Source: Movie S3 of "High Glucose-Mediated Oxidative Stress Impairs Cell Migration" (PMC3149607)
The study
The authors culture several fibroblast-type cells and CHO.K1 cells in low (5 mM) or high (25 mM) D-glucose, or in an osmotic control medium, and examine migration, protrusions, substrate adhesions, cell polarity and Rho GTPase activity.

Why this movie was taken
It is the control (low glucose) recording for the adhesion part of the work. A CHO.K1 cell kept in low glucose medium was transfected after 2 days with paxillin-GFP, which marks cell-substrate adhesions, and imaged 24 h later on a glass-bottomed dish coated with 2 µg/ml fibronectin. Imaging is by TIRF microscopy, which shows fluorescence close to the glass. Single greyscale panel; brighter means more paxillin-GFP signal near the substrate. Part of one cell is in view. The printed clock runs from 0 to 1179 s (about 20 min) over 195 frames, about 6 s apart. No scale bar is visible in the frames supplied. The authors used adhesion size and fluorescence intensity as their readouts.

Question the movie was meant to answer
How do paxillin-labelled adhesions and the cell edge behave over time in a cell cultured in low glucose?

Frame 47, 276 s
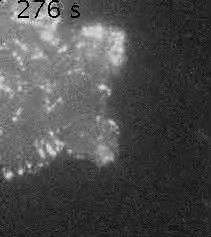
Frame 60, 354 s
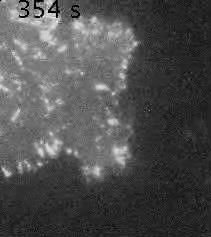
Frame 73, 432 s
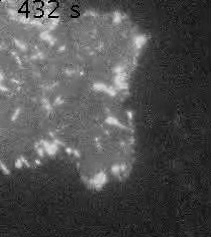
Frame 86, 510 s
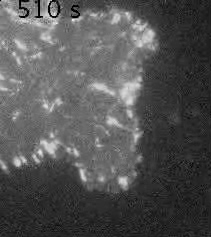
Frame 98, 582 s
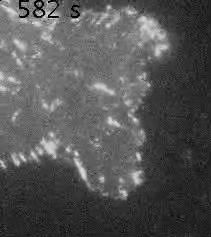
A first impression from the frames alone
The longest-lived new adhesions all start at stalled or inward-curving edge, not at the advancing convex corners. Seen: four adhesions that outlast the advancing edge each start where the margin is locally stalled or concave. They are the streak from the stalled edge (about 230-290 s), the tapered streak near the notch (about 330-430 s), the compact adhesion in the concavity under the upper corner (about 650-700 s), and the inner-flank adhesion beside the bend (about 500-580 s). The brighter clusters at the convex corners mostly disperse within a minute or two while the edge is advancing. Established: concave free edges often carry tensioned actin arcs, and tension can stabilise adhesions. Inference: the edge geometry at birth may predict adhesion lifetime better than initial brightness does. An alternative is that slow local edge speed, rather than curvature, gives these contacts time to mature.

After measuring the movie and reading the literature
Edge shape does not predict lasting cell contacts
In two filmed cells, attachment spots that formed under inward-curving edge lasted no longer than spots that formed under outward-bulging edge, although one of the four spots that prompted the idea does fit it.

A crawling cell makes many small contacts under its front; most vanish and a few last. The first reader picked four lasting ones in this low-glucose CHO cell and proposed that all began at stalled or inward-curving edge, while contacts at the outward corners dispersed.

The main test came out against this. All four adhesions are real, lasting 600 to 948 s and still present at the end [21]. But with edge masks that read known convex and concave points correctly, only one of four, the mid-edge streak, began at clearly concave, slow edge. The tapered and compact ones began at roughly average curvature where the edge had just been faster than most, the flank one at slightly convex edge [12]. The notch beside the compact adhesion deepened after its birth [12].

Corner-born contacts can also last. One from the bright lower-corner cluster persisted, dimming, for 600 s, and another at convex edge for 726 s [33]. Two other candidates were withdrawn because they slide or merge [33].

Counting every tracked birth near the edge gives the same answer. In this cell, 17 of 65 in the most convex third and 8 of 65 in the most concave third lasted three minutes; a stricter mask gives 13 of 66 and 10 of 66. Among those lasting six minutes, 6 of 55 and 4 of 55 (stricter: 3 of 55 and 4 of 56). In the high-glucose Movie S4, 25 of 160 and 18 of 161 lasted three minutes. Correlations stay within nulls that keep neighbouring births together, so there is no convex advantage either. Matched for edge speed, the concave half never had more long-lived contacts, in 12 of 12 comparisons. A 35% lifetime gain per standard deviation of concavity would almost always have been found; a 20% gain could be missed in this movie [32].

Some results favour the reader: the streak, and a few small positive coefficients whose intervals span zero [12, 14]. Early brightness predicts survival weakly, partly perhaps because dim spots drop out sooner. Slower edge predicts it in S4, but unreliably here [12, 14].

Cause is untested: there is no actin, myosin or perturbation, and whether slow edge helps adhesions or adhesions slow the edge cannot be told. Only two cells were counted.

Figure 3B of the paper marks maturing adhesions around convex lobes as well [15]; lifetime against edge shape is not in the parts examined. The nearest paper opened reports paxillin adhesions more dynamic at protruding than retracting edges [29]. What remains is a two-cell negative result.

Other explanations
1. Concave edge at birth stabilises adhesions (the reader's). For: the streak, 1 of 4 [12]; a row that lasts on the flank beside the S4 notch, by eye [7]. Against: counts and speed-matched tests in both movies [32]; two convex-born survivors of about 10 and 12 min [33]. About 5%; an effect below x1.2 per SD is not excluded in S3.
2. Slow local edge, not curvature (the reader's alternative). For: S4 fits [14]. Against: unstable in S3 [12, 14]; two of the named four appeared where the edge had just been faster than most [12]. As a real but weak effect, about 50%; direction untested, since the speed window spans 30 s either side of birth.
3. A persisting adhesion pins the edge, so concavity follows it. For: one case, the compact adhesion [12]. Against: not counted over other adhesions, no perturbation. About 10%.
4. Measurement limits: crowded corners swap identities; dim spots drop out sooner, which inflates the intensity effect; tracks are cut at movie end. Certainly present; swaps could lengthen corner tracks, which is why two lobe sites were withdrawn [33]. They might blur, but a net-displacement limit did not reveal, a concavity effect [14]. Rivals 2-4 can coexist.

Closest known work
Nearest: PMC6686007 (passages read [29]): paxillin TIRF, wild-type adhesions smaller and more dynamic at protrusive than retracting edges. Same: edge motion goes with adhesion stability. Differs: edge classes, not per-adhesion speed or curvature at birth. What is left as new here: only a two-cell null for curvature at birth.
PMC4167701 (passages read [22]): filopodia shaft adhesions grow sideways once the lamellipodium stops. Same: stalling and maturation. Differs: filopodia, no curvature.
PMC10482382 (passages read [23]): focal adhesions at convex, actin cables at concave fronts of MDCK colonies; opposite to the claim, multicellular.
PMC12527913 (passages read [31]): curvature sets adhesion orientation in MDCK gap edges; lifetime at birth not found in passages read.
PMC2535565 (passages read [24]): small edge adhesions turn over without maturing; no curvature result found.
PMC3726642 (abstract only [17]): lifetime reduced at low tension.

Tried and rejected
Loose S3 mask (0.45) misread the convex control point; masks 0.6 and 0.7 replaced it [12], and S4 was repeated at 0.6 [32]. Automatic back-tracking jumped clusters and entered defocused frames; births were set from frame views [10]. An apparent convex advantage in S3 (p=0.034 [12]) fell inside the cluster-preserving null [32]. The first power estimate (0.94 [21]) ignored clustering and was replaced [32]. Two upper-lobe counterexamples were withdrawn after kymographs [33]. Edge speed as the sole explanation in S3 was unstable [12, 14].

